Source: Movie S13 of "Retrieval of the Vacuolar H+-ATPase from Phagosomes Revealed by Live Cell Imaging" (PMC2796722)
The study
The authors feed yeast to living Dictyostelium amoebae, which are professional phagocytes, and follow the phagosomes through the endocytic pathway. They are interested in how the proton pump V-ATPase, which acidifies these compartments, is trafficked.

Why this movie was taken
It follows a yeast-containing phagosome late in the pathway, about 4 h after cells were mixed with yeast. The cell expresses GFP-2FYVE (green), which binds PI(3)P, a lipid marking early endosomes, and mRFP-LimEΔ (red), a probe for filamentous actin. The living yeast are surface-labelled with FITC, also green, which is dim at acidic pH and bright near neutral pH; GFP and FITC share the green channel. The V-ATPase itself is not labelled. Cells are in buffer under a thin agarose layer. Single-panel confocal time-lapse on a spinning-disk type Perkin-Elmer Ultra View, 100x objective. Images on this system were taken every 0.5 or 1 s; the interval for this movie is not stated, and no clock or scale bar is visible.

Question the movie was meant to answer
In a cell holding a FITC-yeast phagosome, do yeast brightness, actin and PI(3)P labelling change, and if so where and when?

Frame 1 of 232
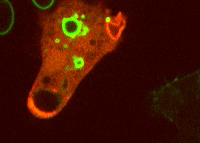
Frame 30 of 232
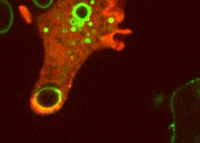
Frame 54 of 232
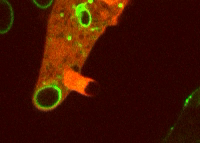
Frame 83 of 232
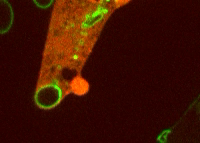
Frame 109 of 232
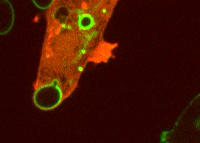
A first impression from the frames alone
Neutralisation comes first and F-actin follows within a few frames. The FITC wall goes from nearly dark to a full bright ring at about frames 26-30. F-actin appears on the cell-body face only from 31-32 and surrounds the yeast by 34-38. In the usual late pathway in this amoeba, pump removal and gradual neutralisation precede exocytosis. Here an abrupt pH jump could itself trigger actin assembly, for example through a fusion pore, entry of buffer ions, loss of membrane tension, or mixing with plasma-membrane lipids. A trigger acting at the pore would predict actin at the rear. The strongest new actin instead appears on the opposite face, where spare membrane lies.

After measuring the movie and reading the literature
Yeast compartment neutralises seconds before new actin appears
In three filmed amoebae, a jammed acidic yeast compartment lost its acidity abruptly and new actin rose on its swollen inner side within about 4 to 16 frames; the source paper already draws this order, one cell had actin there beforehand, and nothing shows that the pH change causes the actin.

What cannot be decided comes first. No movie here raises pH without a pore, and none combines an impermeant dye with actin. So the cause of the actin is untested. One of the three comparable events also meets the reader's own refuting condition.

The setting is an amoeba under agarose trying to leave a yeast-filled, acidic compartment jammed at its rear. The yeast wall carries a pH-sensitive dye; red marks F-actin.

In this movie (1 event) the reported order is real. On the side facing the cell body the dye starts to brighten at frame 27 and is half bright at 28.9; actin starts at 31-32 and is half up at 33.0. Exactly where the new cap forms, the lag is shorter, about 1.5-2 frames. Frames are about one second, inferred from Fig 11B. Repeats and gain change are excluded.

Two corrections matter. A dark cap of fluid opens on that face with the same onset as the dye (frame 26) but reaches half about two frames earlier. Swelling is thus at least as early as neutralisation. And the rear was already packed with actin that clips the detector, with its saturated area roughly doubling around the event, so new rear actin cannot be excluded.

Across movies, new cap actin rises after the dye jump in 3 of 3 events. In S10 the dye jumps at 161 and cap-side actin passes threshold at 176. In S11 the dye jumps at 43 and cap actin passes threshold at 50, though a faint line is visible from 44-45. But in S11 actin already surrounded the dim yeast, including the inner side, and fell before rising again. Actin therefore does not require neutralisation, in 1 of 3. In the normal route, S7 (1 of 1) shows a visible yeast with almost no actin, and the paper places actin within about two minutes of pump removal. pH as sole trigger is poorly supported, not excluded.

The best account is that the compartment connects to the outside, buffer enters, it swells and neutralises, and actin assembles on spare membrane to detach and drive a vacuole. The pore is inferred, helped by the authors' dextran dilution in another cell. Lipid probe and myosin-IB arriving before separation suggest a primed membrane, one cell each.

The source paper draws this order (Fig 7), shows this cell (Fig 11B) and proposes buffer influx. A fly gland study reports pore before actin by 57±18 s. What remains new is a measured lag and early swelling in a single cell: confirmed, mostly known, low interest.

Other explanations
1. pH rise alone triggers actin: about 0.07. For: order in 3 of 3 events. Against: actin around the dim yeast in S11 (1 of 3) and around the yeast before vacuole separation in Fig S4, where pH is not reported; S7 (1 of 1) has a visible FITC yeast with almost no actin; in the normal route actin comes within about two minutes of pump loss, not seconds. In S13 swelling reaches half before FITC. Slow and abrupt neutralisation may differ, so not excluded.
2. Membrane expansion triggers actin: about 0.3 as a component. Cap opens first in S13 (1 event measured); not separated from a pore.
3. Plasma-membrane lipid entering through the pore: about 0.25 as a component; suggested in fly salivary gland; no lipid probe in these three movies. Against as sole cause: PHcrac binds the stalled phagosome before expansion (Fig 11A, one cell).
4. Common upstream state (stall, PHcrac lipid, myosin-IB, cortex contact) drives both: about 0.3. For: Figs 9 and 11A, one cell each, and prior actin in S11 and Fig S4.
5. Crosstalk, focus or display artefact: under 0.03. On the cell-body face green rises while red falls, frames 26-29; late green-to-red slope about 0.13. Focus cannot be tested in one plane.

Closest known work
Nearest: PMC2796722 (source, opened). Same cell, same order in stills and drawing, same influx explanation. Left as new: only the measured lag and that the cap opens about 2 frames before FITC reaches half, in one event.
PMC4686765 (passages opened): Drosophila salivary gland, pore before vesicle F-actin by 57±18 s (n=11), PIP2 redistribution before actin, membrane mixing suggested as trigger. Same logic; different organism, slower, dextran entry instead of pH.
PMC6700138 (passages opened): actin coat on surfactant vesicles shortly after pore opening.
PMC5900056 (passages opened): Cryptococcus leaves Dictyostelium by WASH-dependent exocytosis and by an actin-independent route; nothing in those passages on this order.
PMC5450189, PMC3388092, PMC4359923, PMC4852769, PMC7348895: search abstracts only, not opened.

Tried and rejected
Repeated frames and gain change: rejected. Leak of red into green as the source of the FITC rise: rejected on the cell-body face. Rear actin timing: not measurable because red clips. FITC spread from the rear: hint only. My earlier statement that cap and FITC rise strictly together is withdrawn: same onset, but the cap reaches half about 2 frames earlier. My earlier dark-cap value of 12 px at frame 35 was one frame off; frame 35 is 23 px and frame 36 is 12. One search for a pH trigger of phagosomal actin found no direct report, which is not proof of absence. Movies S6, S8, S9 and S12 not opened.

